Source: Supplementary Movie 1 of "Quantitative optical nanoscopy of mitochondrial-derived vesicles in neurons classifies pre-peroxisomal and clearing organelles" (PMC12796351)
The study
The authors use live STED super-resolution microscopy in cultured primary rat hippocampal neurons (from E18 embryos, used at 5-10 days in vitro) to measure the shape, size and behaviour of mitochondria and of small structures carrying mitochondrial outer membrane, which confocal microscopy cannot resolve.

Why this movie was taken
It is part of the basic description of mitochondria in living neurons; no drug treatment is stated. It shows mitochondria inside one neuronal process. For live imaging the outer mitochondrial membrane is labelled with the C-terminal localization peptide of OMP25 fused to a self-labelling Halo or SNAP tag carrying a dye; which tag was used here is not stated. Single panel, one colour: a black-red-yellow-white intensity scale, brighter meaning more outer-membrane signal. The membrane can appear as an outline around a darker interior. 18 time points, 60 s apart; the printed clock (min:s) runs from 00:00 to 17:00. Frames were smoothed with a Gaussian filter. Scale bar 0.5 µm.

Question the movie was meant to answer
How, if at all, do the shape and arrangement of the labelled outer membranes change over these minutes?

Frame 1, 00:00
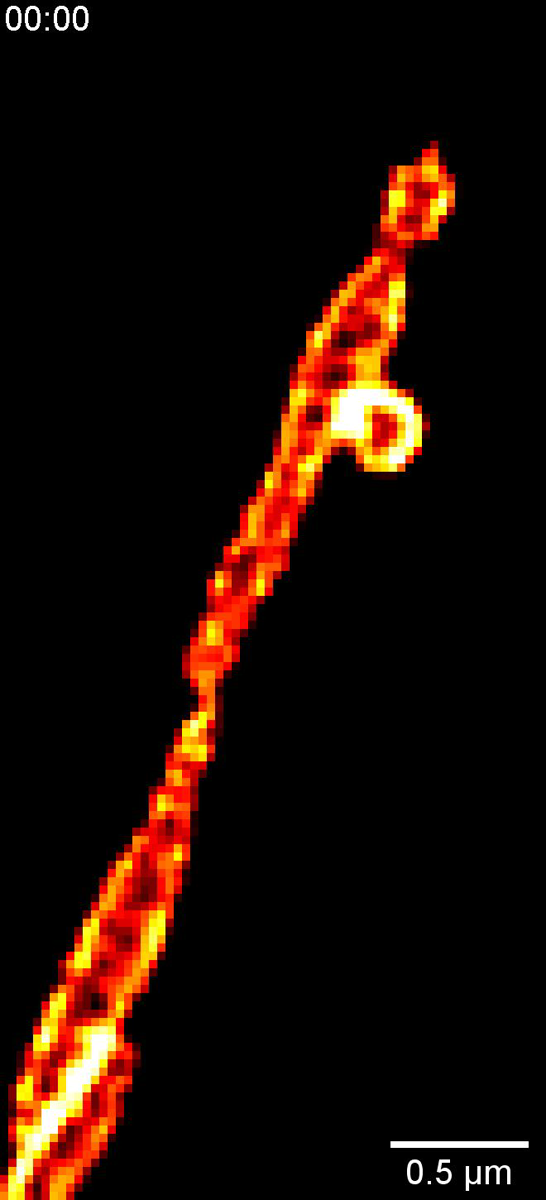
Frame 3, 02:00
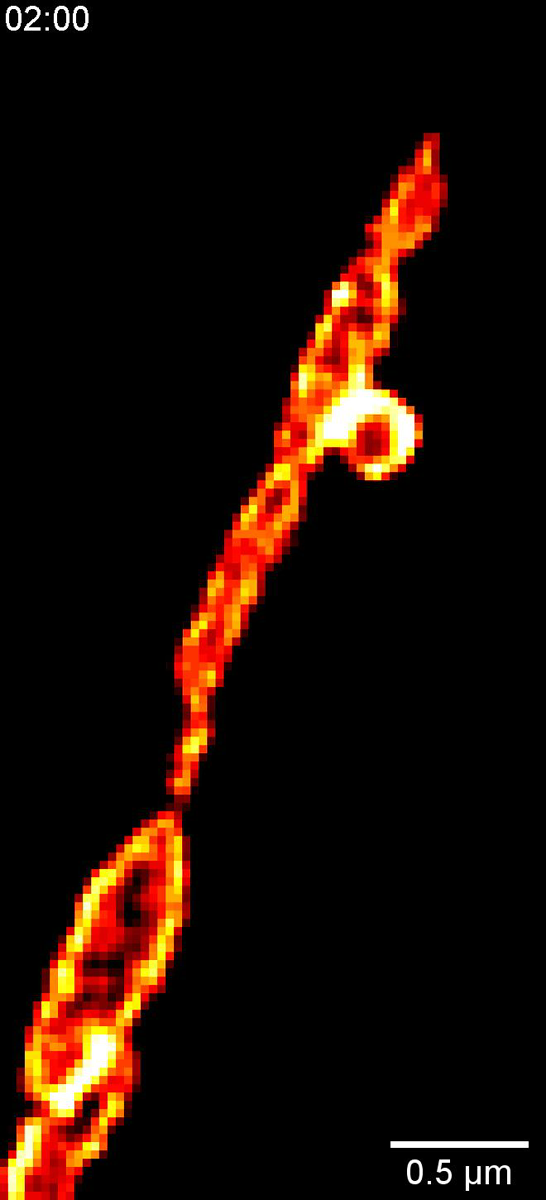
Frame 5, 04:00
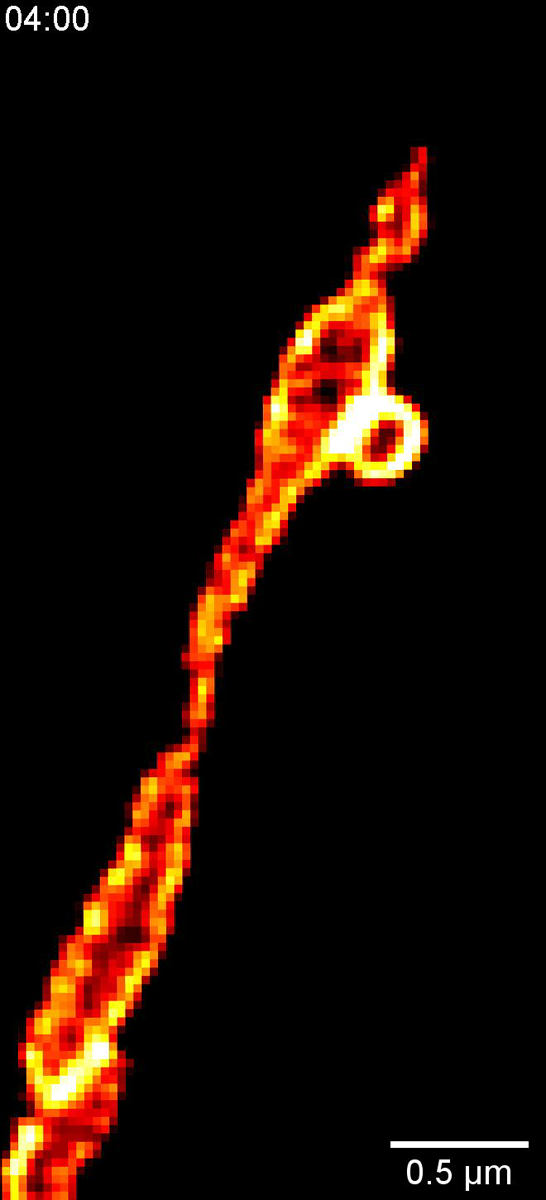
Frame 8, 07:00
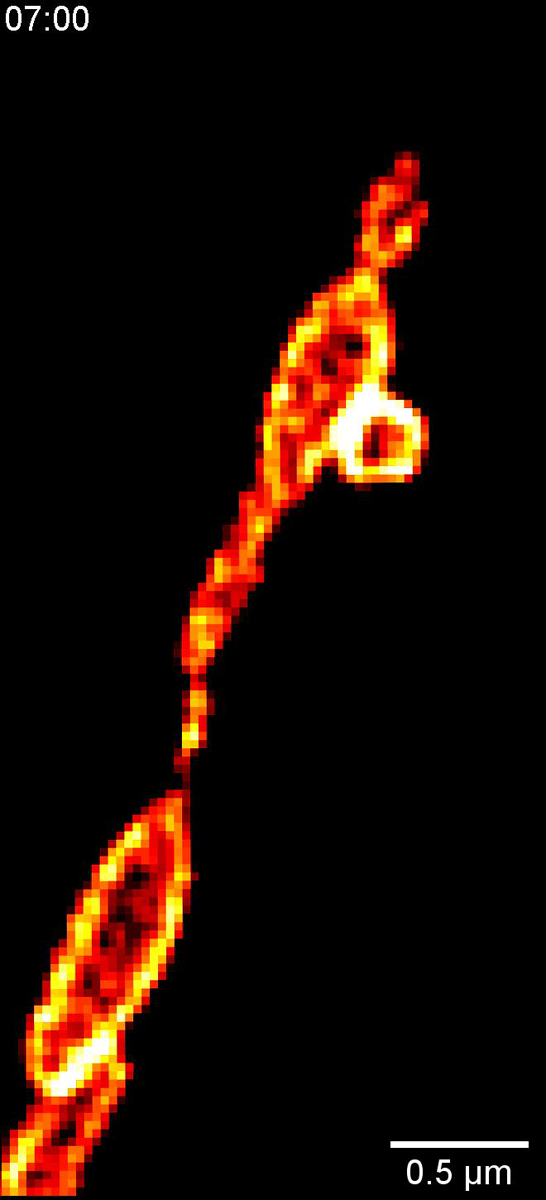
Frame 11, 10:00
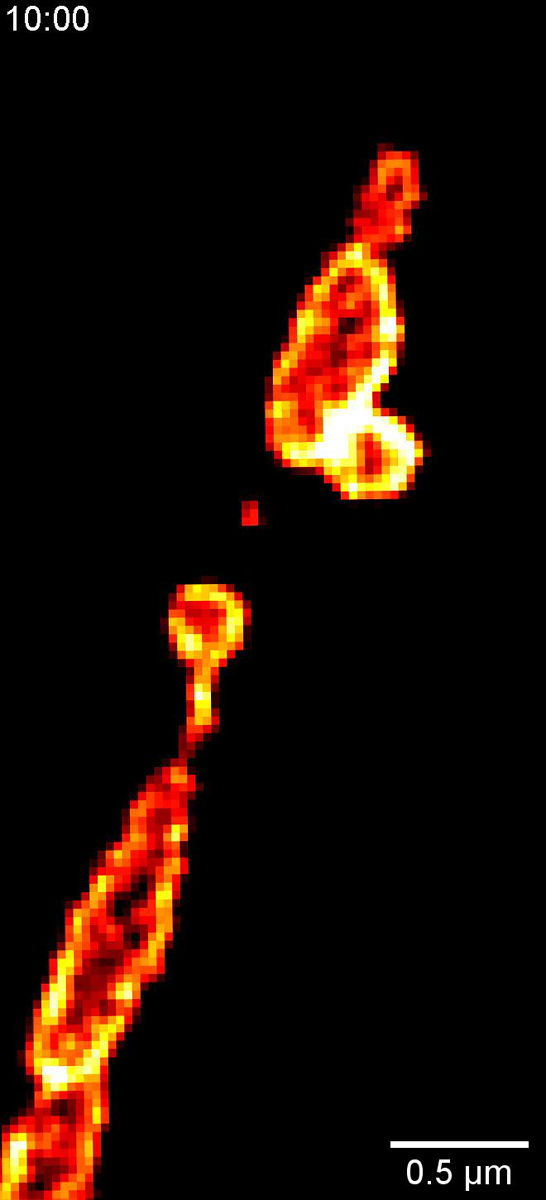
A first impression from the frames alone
The ring is richer in outer membrane than a stalked bulb of similar shape and size. Seen: the ring's free wall, away from the contact, is brighter than any single mitochondrial wall in the same frame. The stalked bulb at 10:00 and 16:00 is an internal control: it is also a small round outline of about 0.26-0.3 µm, yet its wall has ordinary brightness. Small round geometry alone therefore does not readily explain the ring. Inference: the ring has stacked or folded outer membrane, or concentrates the tail-anchored OMP25 probe. Established: mitochondrial-derived compartments in other cells are outer-membrane-rich and can be multilayered, and OMP25 overexpression could itself promote such structures. The ring could also be a damaged or docked mitochondrion with more label.

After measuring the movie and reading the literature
Bright outer-membrane ring beside a neuronal mitochondrion
In one movie of one neuron, a small ring touching a mitochondrion has a wall typically about 1.4 times as bright in outer-membrane label as ordinary mitochondrial walls (18 of 18 frames brighter), but this clipped one-colour movie cannot tell extra membrane from the ring's orientation or from more probe.

The tests that would settle the cause cannot be run on this file: unclipped data, a z-stack, an inner-membrane marker, electron microscopy and a change in probe expression. What follows concerns one ring in one movie.

A small ring sits against the upper mitochondrion throughout the 17 minutes. The claim was that its wall holds more outer-membrane signal than a similar stalked bulb, so that roundness is not the reason.

The brightness difference is there. After inverting the colour scale, the ring's free wall peaks at 0.80-0.99 of full scale, with 27-71% of it clipped. In the two frames where the bulb is round, it reads 0.66 and 0.64, against 0.90 and 0.97 for the ring. Mitochondrial walls have medians of 0.65-0.66. The ring exceeds the mitochondrial median in 18 of 18 frames, by 1.40-fold in the median and 1.14 at least, and clipping makes these lower bounds. Two results narrow the claim. The ring passes the 95th percentile of mitochondrial walls in only 6 of 18 frames, so 'brighter than any single wall' is wrong. In frame 7 its integrated wall signal is no higher than the bulb's. The bulb is also about 15% smaller.

The cause is untested. A model with assumed blur gives a single-membrane sphere no brighter a wall than a mitochondrial tube, so roundness alone does not explain the ring. An ordinary capsule with 200-400 nm of straight wall along the viewing axis would look 1.3-2.1 times brighter, and the bulb, whose stalk lies in the image plane, does not control for that. An end-on tube should have a dark centre, an enriched shell a raised one. The centre is raised at least 1.2-fold over mitochondrial interiors in 14 of 18 frames but not in frames 6-8. I put real enrichment, by denser probe or more membrane, at about 50% and orientation at about 35%.

None of five other movies shows a comparable resolved ring. Movie 4 has an outer-membrane-only blob, unresolved and no brighter than the brightest mitochondrial pixels.

The paper prints this ring in Supplementary Fig. 1j, but the passages and legend I read address the fission and the 90 nm vesicle. The opened main figures class such structures by size and markers, not by wall brightness.

The nearest paper I opened describes outer-membrane-rich multilamellar bodies on yeast mitochondria. What remains new is a single neuronal example of similar appearance, whose identity is unproven and which the OMP25 probe itself might have caused.

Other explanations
1. End-on geometry (about 35%): an ordinary single-membrane capsule or short tubule standing partly along the optical axis. With an assumed 500-700 nm axial blur, a 200 nm straight section plus caps gives a wall 1.3-1.5 times a mitochondrial tube, and 400 nm gives 1.6-2.1 times. For: a dark lumen in frames 6-8 (3/18; 0.19-0.21). Against: the raised lumen in 14/18 frames. The bulb does not control for orientation, because its stalk lies in the image plane.
2. A separate small or damaged mitochondrion carrying more label, or better focused (about 10%). The paper finds OXPHOS-positive MDSs larger than negative ones. No inner-membrane marker here; untested.
3. Pure display or clipping artefact (about 5%). Against: clipping shrinks the excess, and the comparisons are within frame. Supp Fig 1j shows the ring bright at 0' and 10', less so at 11'. Bleach correction, used when necessary, cannot change within-frame ratios if it is global.

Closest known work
Nearest opened: PMC13278180 (keyword passages). Yeast mitochondrial-derived compartments are Tom70-enriched, Tim50-excluding multilamellar spheres that form from the outer membrane and buffer its protein load. Same: a round, outer-membrane-bright body at a mitochondrion. Differs: yeast, stress-induced, other marker, inner membrane shown to be absent. Left as new: one unstressed neuronal example with a measured wall excess, identity unproven.
PMC12796351 (opened, source): prints the ring in Supp Fig 1j and describes outer-membrane-only MDSs; no wall brightness measured in what I read.
PMC11320809 (multilamellar MDCs): tried, not in the open collection, not read.
PMC4713473 (abstract only): Arabidopsis outer-membrane protrusions and vesicles without matrix marker.
PMC13605720 (abstract only): Yme1 needed for MDC formation.
The six searches returned no neuronal or live-STED report of an outer-membrane-enriched ring; the searches read titles and abstracts only.

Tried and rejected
Exact enrichment factor: rejected, 27-71% of free-wall angles are clipped.
Lumen level to separate an enriched shell from an end-on tube: inconclusive; 14/18 frames lean to the shell, frames 6-8 to the tube.
Contact-patch brightness: rejected, clipped and two walls add there.
Movie 4's magenta-only vesicle as a repeat: rejected. Its peak of 137-164 is above the median mitochondrial pixel (86-92) but below the 95th percentile (168-188), and it is not resolved as a ring.
Per-frame wall integral as a second measure of excess: supports it in 17/18 frames, not in frame 7.

